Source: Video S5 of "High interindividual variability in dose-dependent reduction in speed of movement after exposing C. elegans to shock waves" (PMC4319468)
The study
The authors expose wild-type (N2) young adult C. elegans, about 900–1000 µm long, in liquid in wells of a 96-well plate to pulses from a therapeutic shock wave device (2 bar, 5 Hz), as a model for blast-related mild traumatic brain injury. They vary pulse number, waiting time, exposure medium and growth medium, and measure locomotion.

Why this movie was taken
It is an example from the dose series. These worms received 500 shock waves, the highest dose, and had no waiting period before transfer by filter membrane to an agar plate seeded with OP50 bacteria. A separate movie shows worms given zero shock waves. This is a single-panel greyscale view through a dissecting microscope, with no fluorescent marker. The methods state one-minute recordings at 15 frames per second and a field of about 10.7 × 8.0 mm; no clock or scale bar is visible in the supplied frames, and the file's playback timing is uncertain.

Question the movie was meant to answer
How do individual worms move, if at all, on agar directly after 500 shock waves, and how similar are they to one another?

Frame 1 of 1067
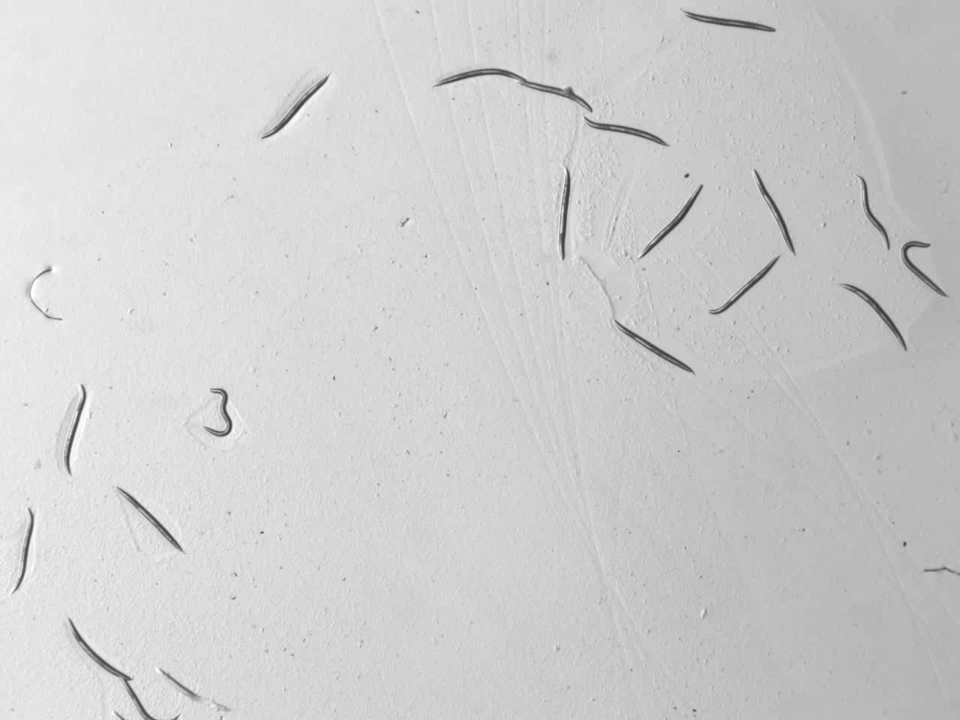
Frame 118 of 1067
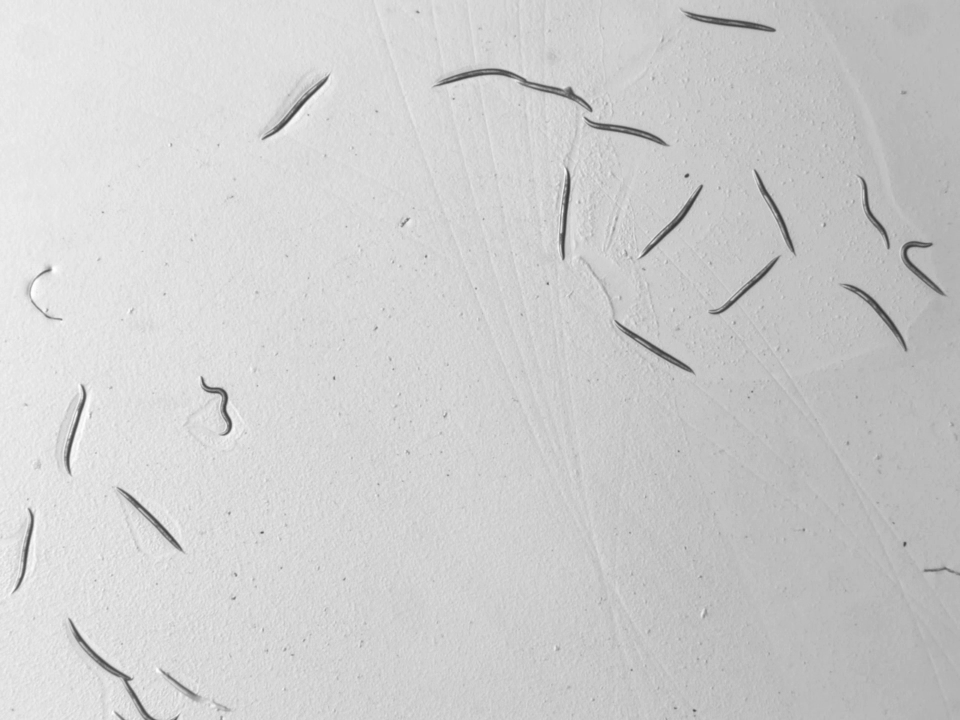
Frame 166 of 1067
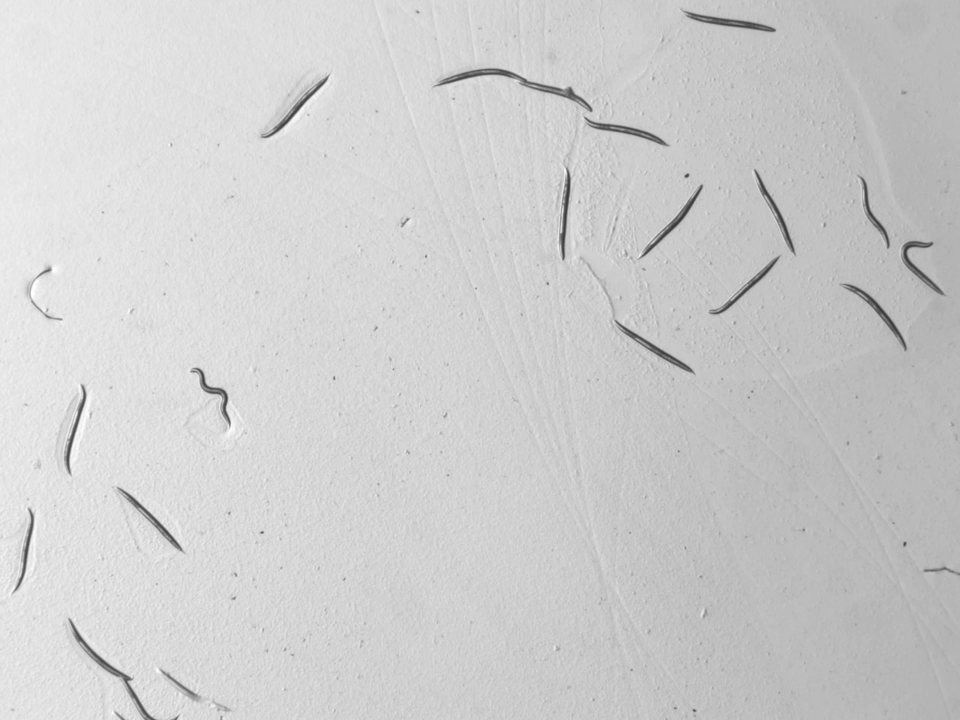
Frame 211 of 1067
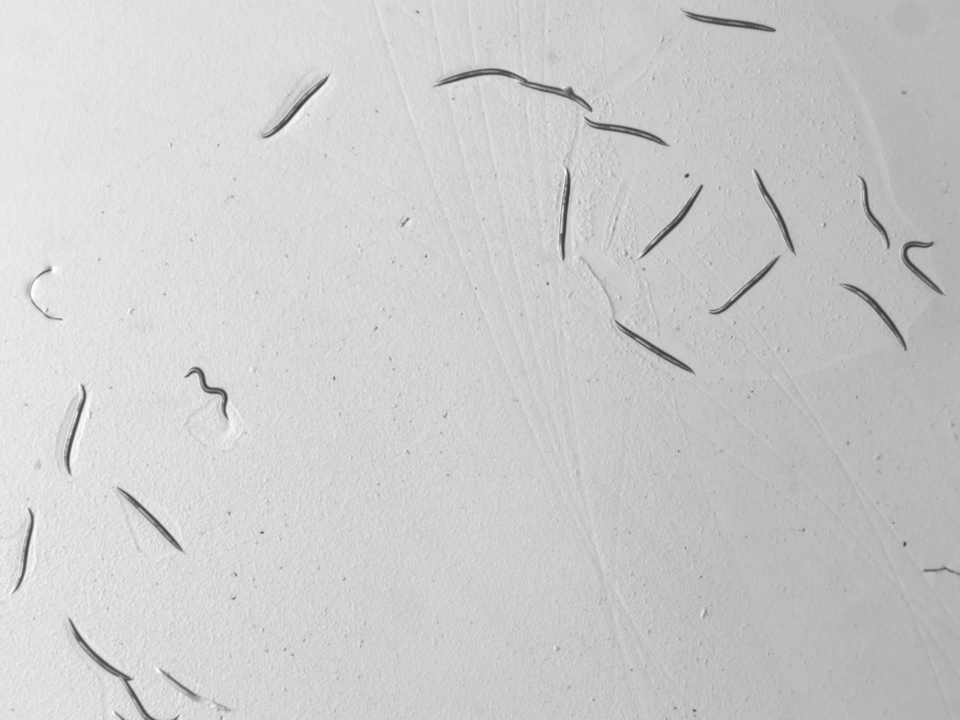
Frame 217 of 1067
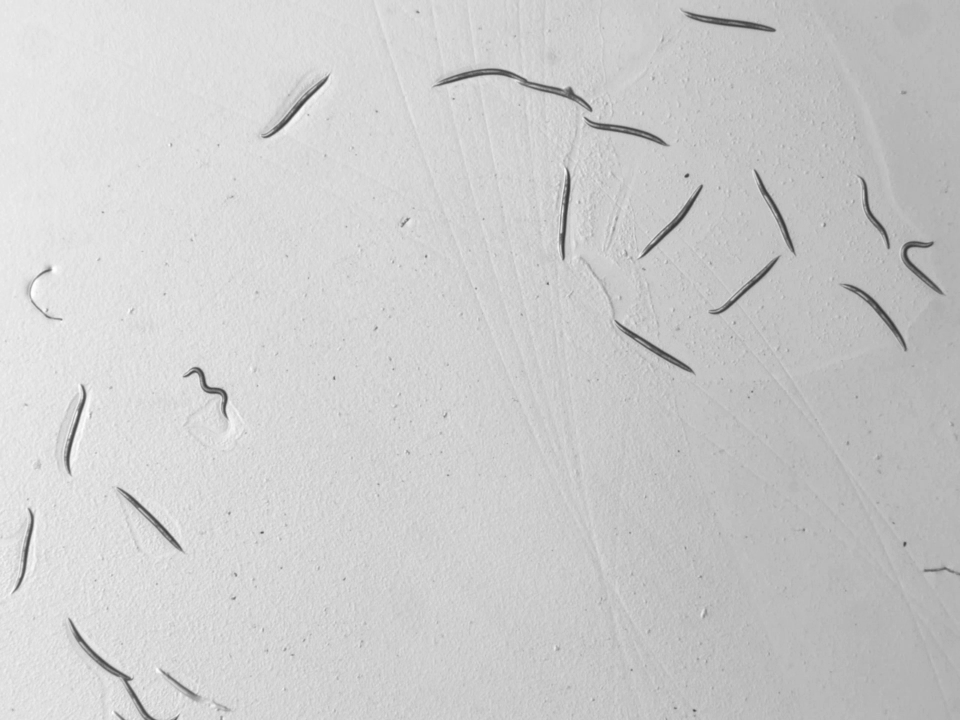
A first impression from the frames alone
One worm runs a very slow crawl: its front end changes side over about 600 frames while the body slides round one fixed hook. Seen: the short arm lengthens and the long arm draws in by about a quarter of a body length, while the main bend stays in place. The leading tip bends away from the long arm until about frame 391, tilts the other way by about 853, and bends away again by about 1003. Established: healthy crawling bends cycle in seconds. From the notes, the crawler adds a half-bend in roughly 30-40 frames. Inference: the locomotor rhythm in this worm is slowed many-fold, not simply on or off. Its advance per head swing also seems smaller than the crawler's, so rhythm timing and thrust may be impaired separately. A slowed but ordered gait is less expected than paralysis or uncoordinated twitching.

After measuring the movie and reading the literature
One shocked worm crawls in slow motion
In a dish of mostly motionless worms filmed right after 500 shock waves, one bent worm is truly crawling: its bends travel from head to tail in order and without slipping, but about 20 times slower than the plate's one obvious crawler.

The claim kept is narrow: 1 worm, 1 film, 1 wave cycle. Whether the shock waves caused its slow gait cannot be tested here, because there is no earlier recording of it; the mechanism is also untested.

After 500 shock waves most worms on this plate lie straight and still. One hooked worm does not. A skeleton of every stored frame shows its bends fixed on the agar while the body slides through them: the main bend moves from 28% to 52% of body length, an opposite bend follows from about 5% to 29%, and a third forms at the leading end near frames 900-980. The final body lies on its earlier path to 0.19 px on average. Drift is at most 0.2 px, and 13 of 13 other tracked objects barely advance. This is active crawling, not a film pulling on a dead worm.

It is extremely slow: about 2.2% of a body length per 100 frames, against about 45% for the crawler in the same film. One head cycle takes about 960 frames, against about 120. The crawler's half-cycle is about 60 frames, not 30-40 as first estimated, and the crawler itself starts slowly.

The idea that thrust fails separately came out negative: neither worm slips measurably. Advance per cycle is about 0.4 of the crawler's because bends are closely spaced and the middle swing is shallow. Healthy worms in slow states also make more head bends that do not travel (PMC7014571), so this may be a known pattern at an extreme.

In control Video S4, 0 of 32 short windows is a sustained crawl this slow; the one low moving value is a reversal. Video S6, after recovery, holds one milder ordered slow crawler and one worm that mostly swings its head. That second worm, and the low end of the control speeds, keep dwelling open as a rival.

All five figures were opened. The paper reports midpoint speed and a paralysed fraction; this worm would count as moving at about 3.8 um/s, within the plotted slow pile. No waveform is described in what I read or searched. What is new is therefore small: a slip-free slow wave in one shocked worm.

The most open reading, that paralysis is graded from head to body, rests on three worms with one irregularly swinging tip, this hooked worm and the crawler. No worm was seen to pass from one stage to the next.

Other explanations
1. Drift, drying-film pull or elastic recoil (<0.03): excluded by the tests above. Against me: one other worm's tip near (592,111) does creep monotonically by about 0.6-0.8 px, so slight passive creep exists, some 30 times smaller.
2. Normal slow dwelling on food rather than injury (about 0.15 as the main cause): dwelling worms slow the body cycle and head-cast more. Against: 0 of 32 control windows is a sustained crawl this slow. For: control speeds in Fig 2A and 4A reach single-digit um/s, the S6 worm near (290,170) looks dwelling-like, and S4 windows are short.
3. Local drag or capillary trapping at the droplet edge (about 0.2 as a contributor): the worm sits inside the footprint edge; not testable here. No slip argues against it as the main cause.
4. Playback artefact (<0.05): crawler and hook share frames; only absolute units depend on 15 fps. Four early frame pairs are near-duplicates.
5. Backward crawling (about 0.05): the blunter end leads and casts.

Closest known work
Nearest opened: PMC7014571 (Kaplan 2020, passages): slower propagated-bend cycles carry more head-casts, in dwelling on food and RIB inhibition. Same kind of gait change; no injury, and this slowness was not seen in the passages read.
PMC4319468 (source, opened): slowed speed, paralysis, recovery, variability; same animals, no waveform.
PMC12776109 (2025 preprint, passages opened): fewer swimming bends 1 h after 100-500 radial shock waves, counted in liquid; no crawling kymograph.
PMC6726767 (passages opened): ultrasound slows worms or leaves them straight and temporarily paralysed; speed only.
Abstract openings only, not opened: PMC5036823 (electroshock), PMC8560089, PMC5780042, PMC6043530.
Left as new: one slip-free, head-to-tail curvature wave at about 2 %BL per 100 frames straight after 500 shock waves.

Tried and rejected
Drift and film retraction tested and rejected. First skeleton crop clipped the head late in the film; redone larger. A nose periodogram gave no single period, so no head-cast frequency is claimed. Centroid tracking in S4/S6 fragmented and included debris; replaced by path-advance windows, whose low values were checked by eye because reversals cancel. Crawler kymograph limited to frames before 600, when it touches another worm. 'Separate thrust failure' rejected for lack of slip. Not possible here: longer tracking of the same worm, calcium imaging, a before-shock recording.

